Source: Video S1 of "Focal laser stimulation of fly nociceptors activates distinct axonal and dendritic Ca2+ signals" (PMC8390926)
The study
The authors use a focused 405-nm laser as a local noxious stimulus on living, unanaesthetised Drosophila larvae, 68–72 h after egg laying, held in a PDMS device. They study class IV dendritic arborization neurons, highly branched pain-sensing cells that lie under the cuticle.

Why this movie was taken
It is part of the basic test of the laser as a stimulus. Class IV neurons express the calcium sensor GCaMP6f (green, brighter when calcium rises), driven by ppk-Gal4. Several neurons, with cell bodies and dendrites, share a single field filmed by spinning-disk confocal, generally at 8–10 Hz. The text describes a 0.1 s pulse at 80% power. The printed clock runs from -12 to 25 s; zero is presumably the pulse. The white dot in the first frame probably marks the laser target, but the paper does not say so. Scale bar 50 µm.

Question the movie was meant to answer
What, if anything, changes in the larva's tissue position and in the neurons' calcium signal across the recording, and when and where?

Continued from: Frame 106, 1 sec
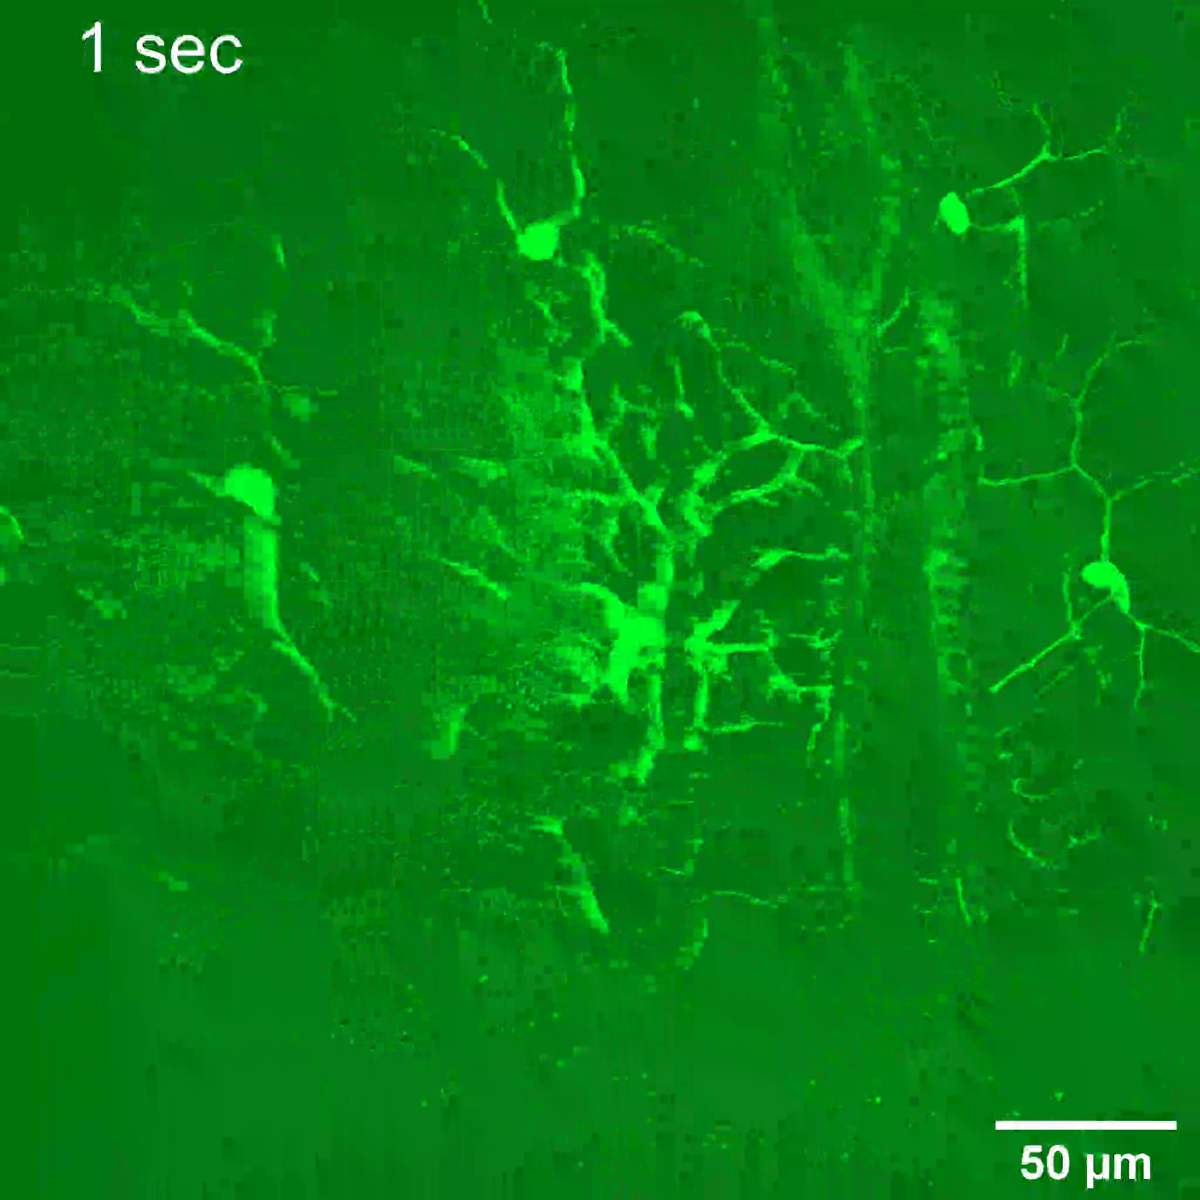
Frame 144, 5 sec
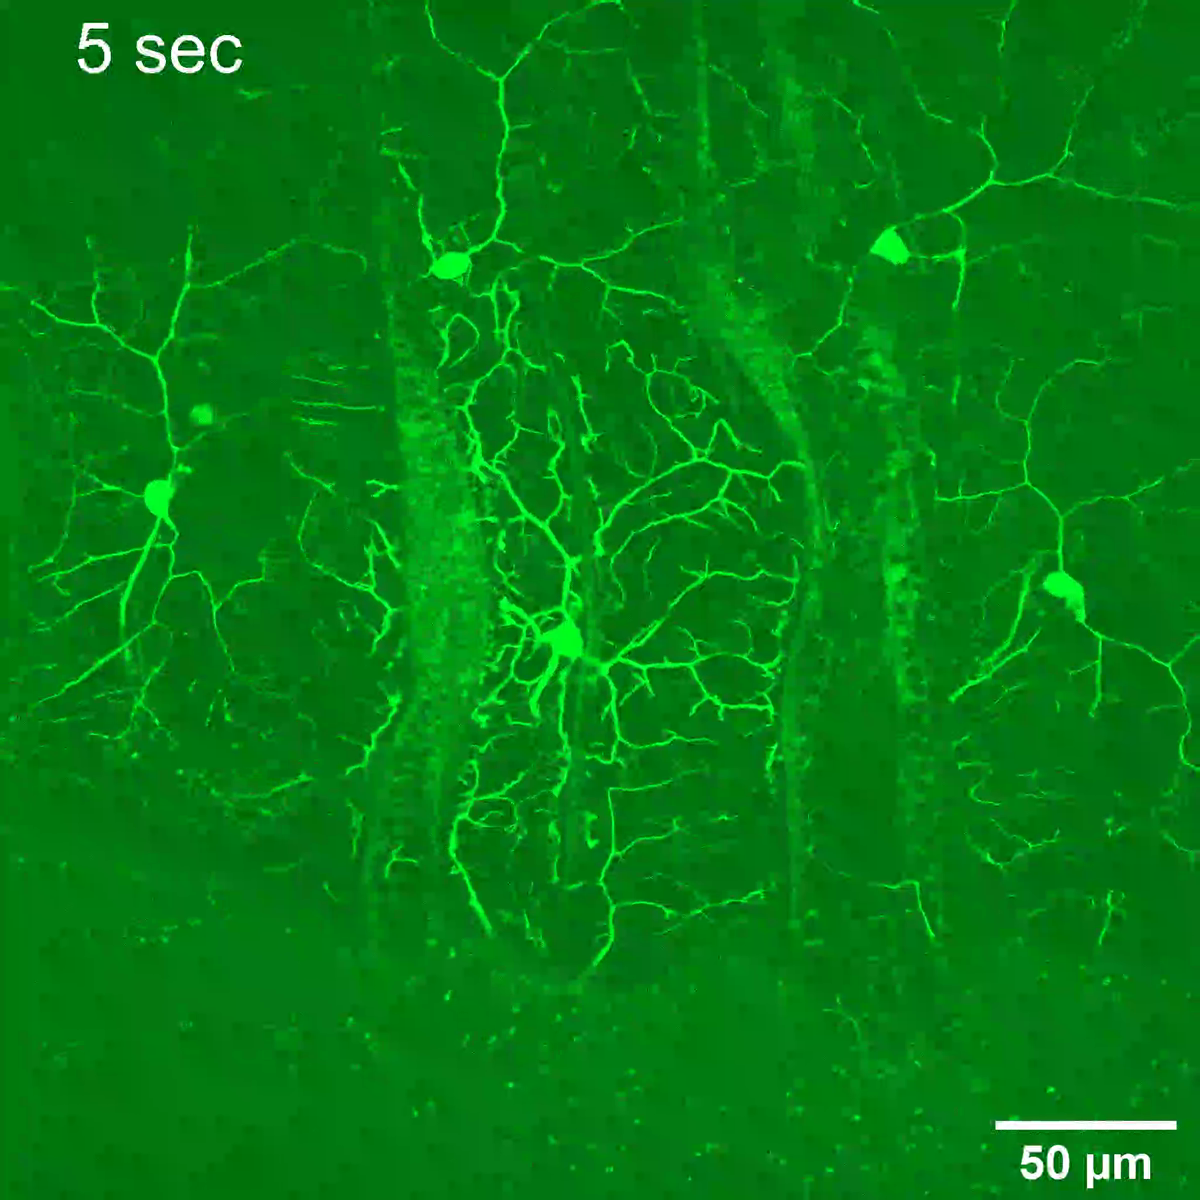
The larva's contraction peaks within about an eighth of a second of the last note, then partly eases while calcium falls slowly in the central neuron. At the peak the adjoining neuron has been pulled about 56 µm and the central main branch point about 28 µm. The branch point then returns all the way to its resting position, fast at first and slowing by about 3 s. The adjoining neuron recovers only to about 24 µm, so the skin between these two columns stays shortened and folds. The neurons past the nearer border travel about 11–18 µm the same way, so much of the branch point's return is whole-tissue sliding. Muscles probably lose tension after the initial burst but keep some tone, though friction in the device could also delay recovery.

The central dendrites lose their saturated thickness yet still outshine neighbouring arbors, and several times outshine their own resting level. This decline over seconds outlasts GCaMP6f's usual response to a single spike, so continued entry, slow extrusion or injury may be holding calcium up. Creasing beside the soma probably explains the interrupted dendrites, though severing is not excluded. Neighbours, back in focus, show no comparable rise; a brief one during the smear could have been missed.

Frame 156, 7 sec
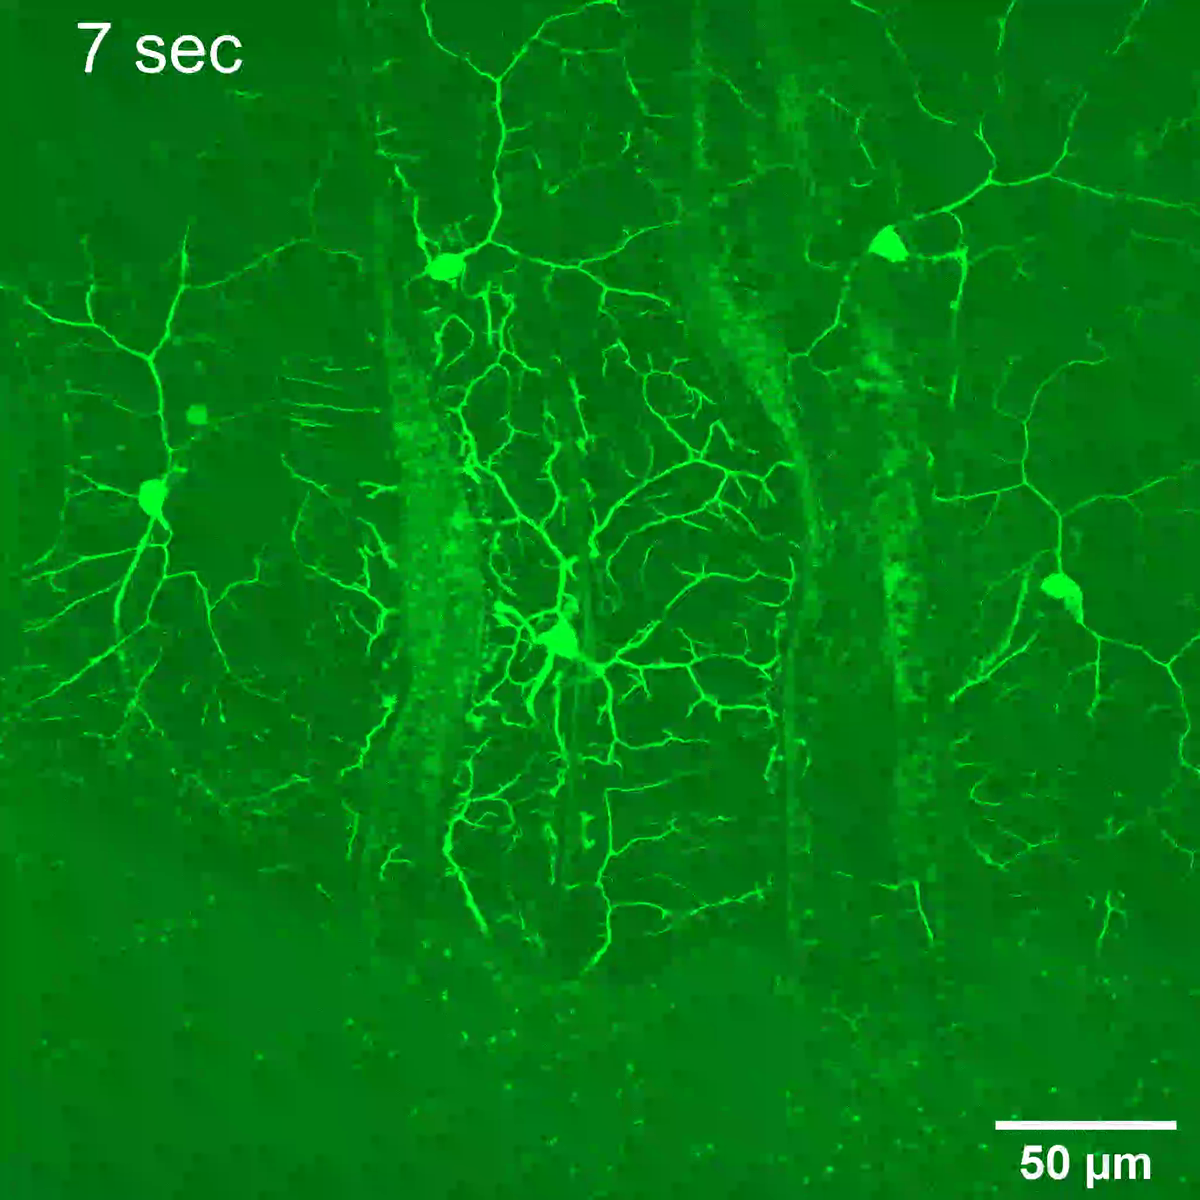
The larva has settled into a held, partly shortened posture, and its body wall is now only creeping back. The neuron in the adjoining column, the one above, the fold and the central neuron's soma and main branch point all slide together, by about 1.3–1.6 µm away from the nearer border, while the neurons past that border move by only about 0.5 µm. The folded skin itself is therefore hardly opening; the lengthening lies within the central arbor on its border side and between that side and the border. This is far slower than the initial rebound, so sustained muscle tone or friction in the device probably limits recovery. No second contraction appears.

The central neuron still holds raised calcium: its dendrites outshine those of its neighbours, and any further fall over this second or so is only a few percent. Branches on both sides of the crease beside the soma stay bright, and the main border-side dendrite can be followed across it to the soma, which favours folding over severing. The neighbours show no rise as the tissue steadies, so nothing suggests a delayed spread of calcium to them.

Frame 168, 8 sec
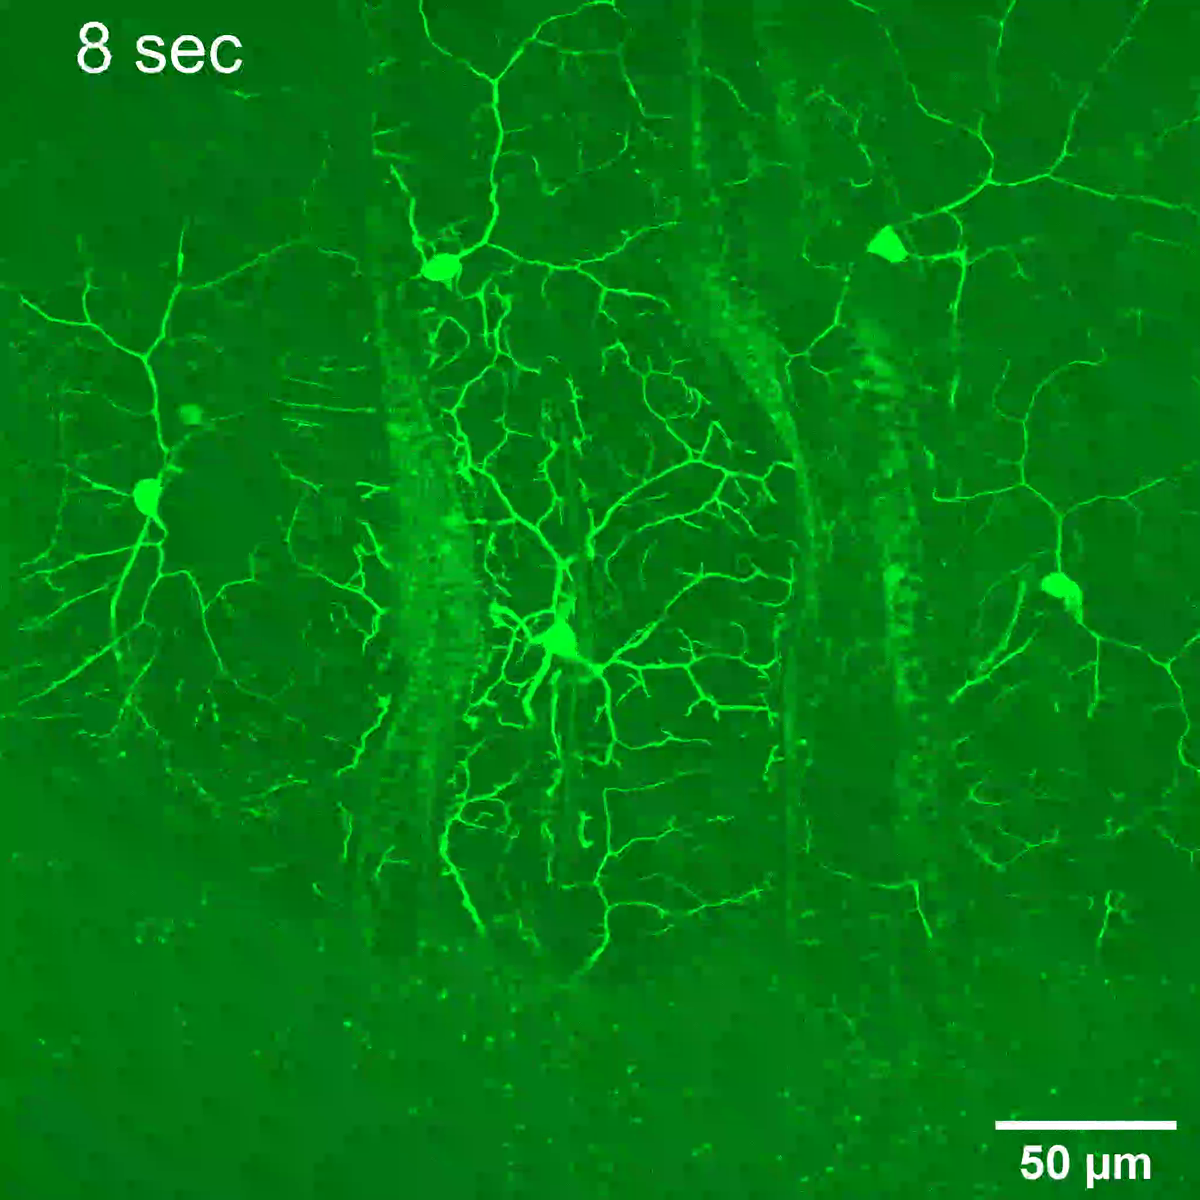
The larva's body wall is still relaxing by slow creep, and the shortened skin around the central neuron is opening further, mostly within its own arbor. The neuron in the adjoining column and the one above each slide about another 1.2–1.4 µm away from the nearer border, the central main branch point follows by about 1 µm and its soma by about 0.6 µm. The central branches on the border side, and the neurons past that border, move by only about 0.3 µm or less. The strain is therefore concentrated between the branch point and the border-side dendrites, where the crease lies, with less at the fold. The creep has barely slowed since the last interval, which suits gradual loss of muscle tone or elastic cuticle recoil against friction; the movie cannot separate these.

The central neuron's dendrites still outshine their neighbours'. Their border-side branches dim by a further few percent, too little to tell clearly from refocusing here, so calcium is clearing slowly at most or is still being supplied. The neighbouring neurons show no rise. With no second contraction, the persisting calcium signal is not accompanied by renewed visible motor output here.

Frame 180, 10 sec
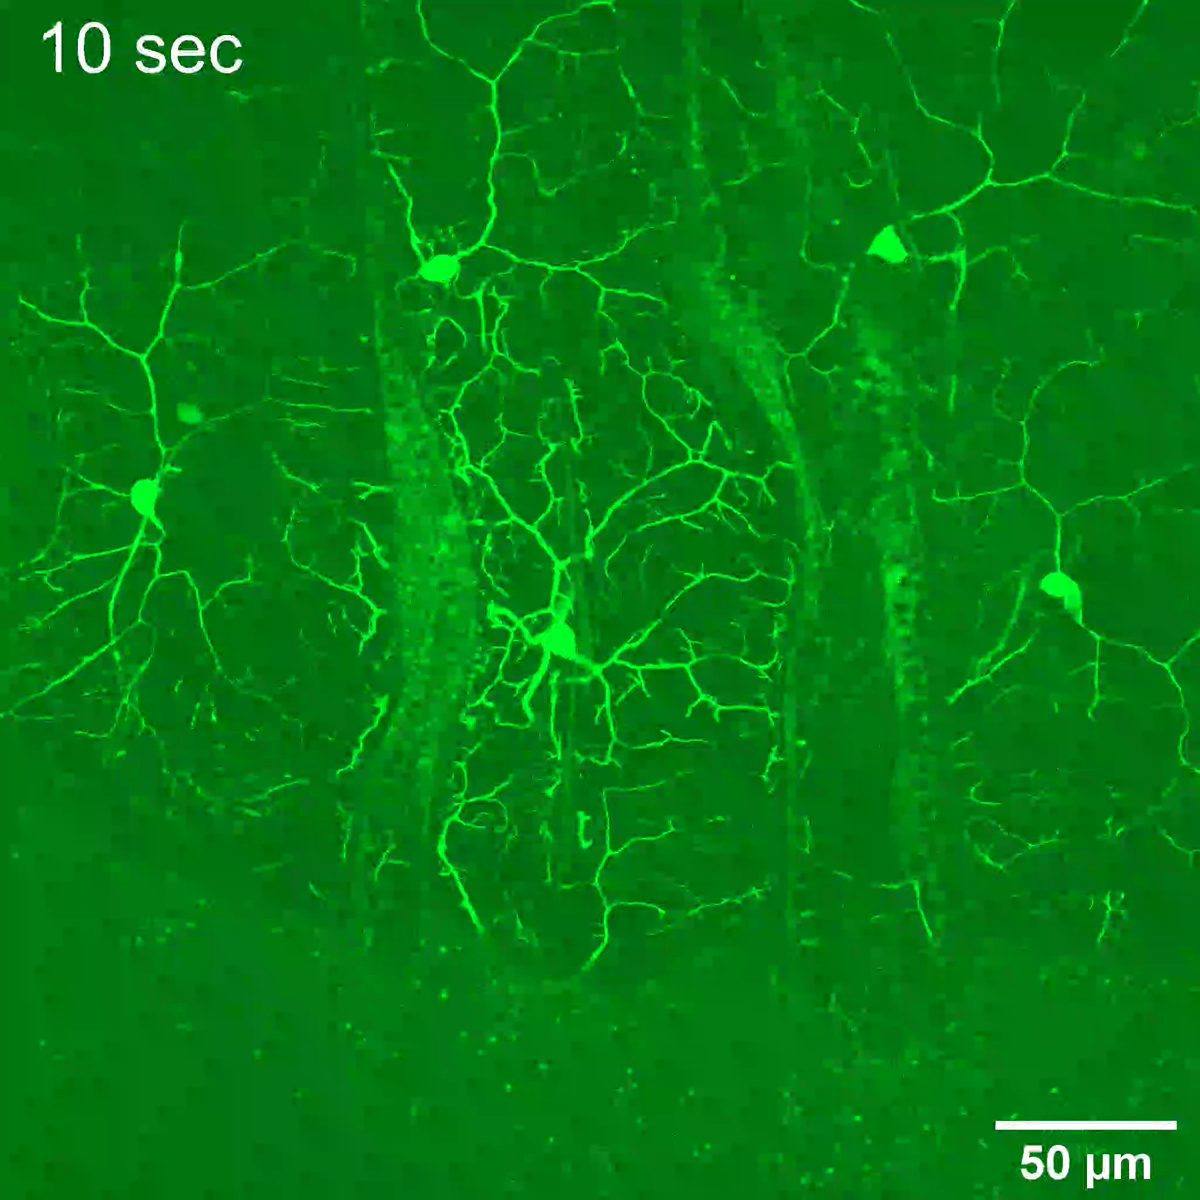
The larva's body wall is settling: the shortened skin is still lengthening, but more slowly. The neuron in the adjoining column, the one above and the central neuron's main branch point each move about 0.6–0.7 µm away from the nearer border, roughly half the previous step. The central soma follows by about 0.3 µm, and its border-side branches and the neurons past the border hold still. The lengthening therefore again lies across the crease beside the central soma rather than at the fold. The slowing fits a viscoelastic body wall approaching a new balance between cuticle recoil and residual muscle tone or friction. The fold remains, so the resting length has not been restored, and no new contraction appears.

The central neuron's dendrites remain brighter than those of its neighbours on both sides of the fold. The branches on the border side have dimmed by roughly 5–10% over this interval, more than their neighbours, so calcium is raised but slowly falling. Slow clearance, continued entry or leakage at injured membrane could hold it up. The branches show no new beading or breaks, and the neighbours show no calcium rise.

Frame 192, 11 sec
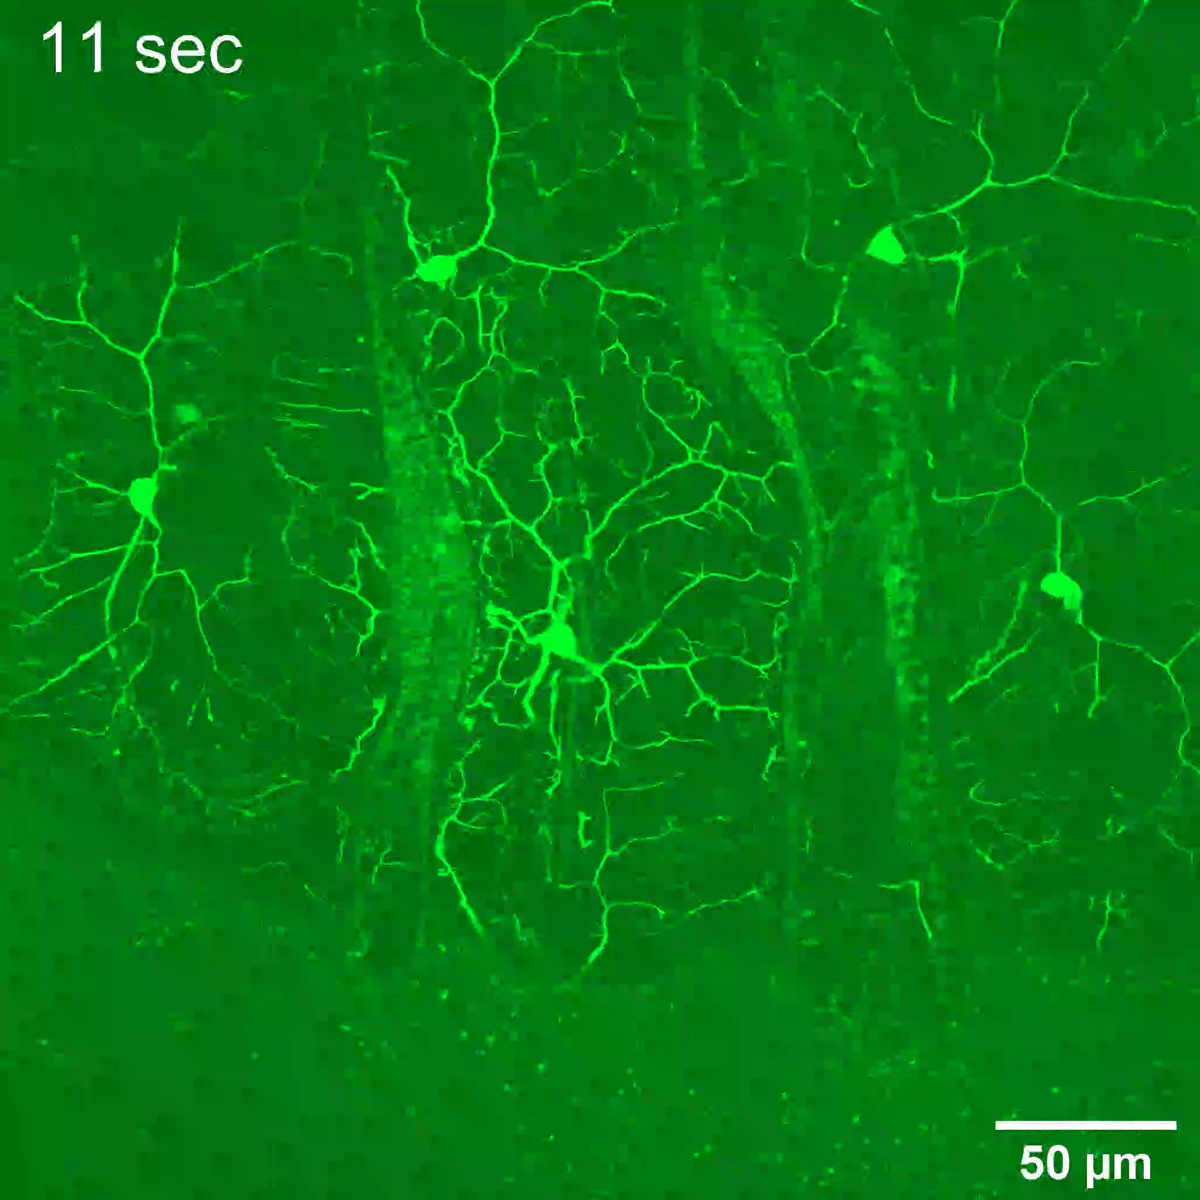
The larva's body wall is still creeping toward a longer resting state, but the change is barely measurable and no new contraction occurs. The neuron in the adjoining column and the one above the central cell each slide roughly another 0.6–0.8 µm away from the nearer border, and the central main branch point follows by about 0.4 µm, while the central soma, its border-side branches and the neurons past the border hold still. This matches the small step of the last interval, so the slowing noted there has not progressed to a full stop. The fold persists, probably because low muscle tone or friction with the device still opposes elastic recoil of the cuticle.

GCaMP6f still reports raised calcium in the central neuron, whose dendrites outshine its neighbours'. The border-side branches have dimmed only slightly more, to roughly three quarters of their brightness at 5 s, so the fall is slow but continuing. About eleven seconds after the pulse, slow clearance, continued entry and membrane injury all remain possible. The neighbours show no calcium rise, and the central branches remain continuous where they are in focus, without new beading.

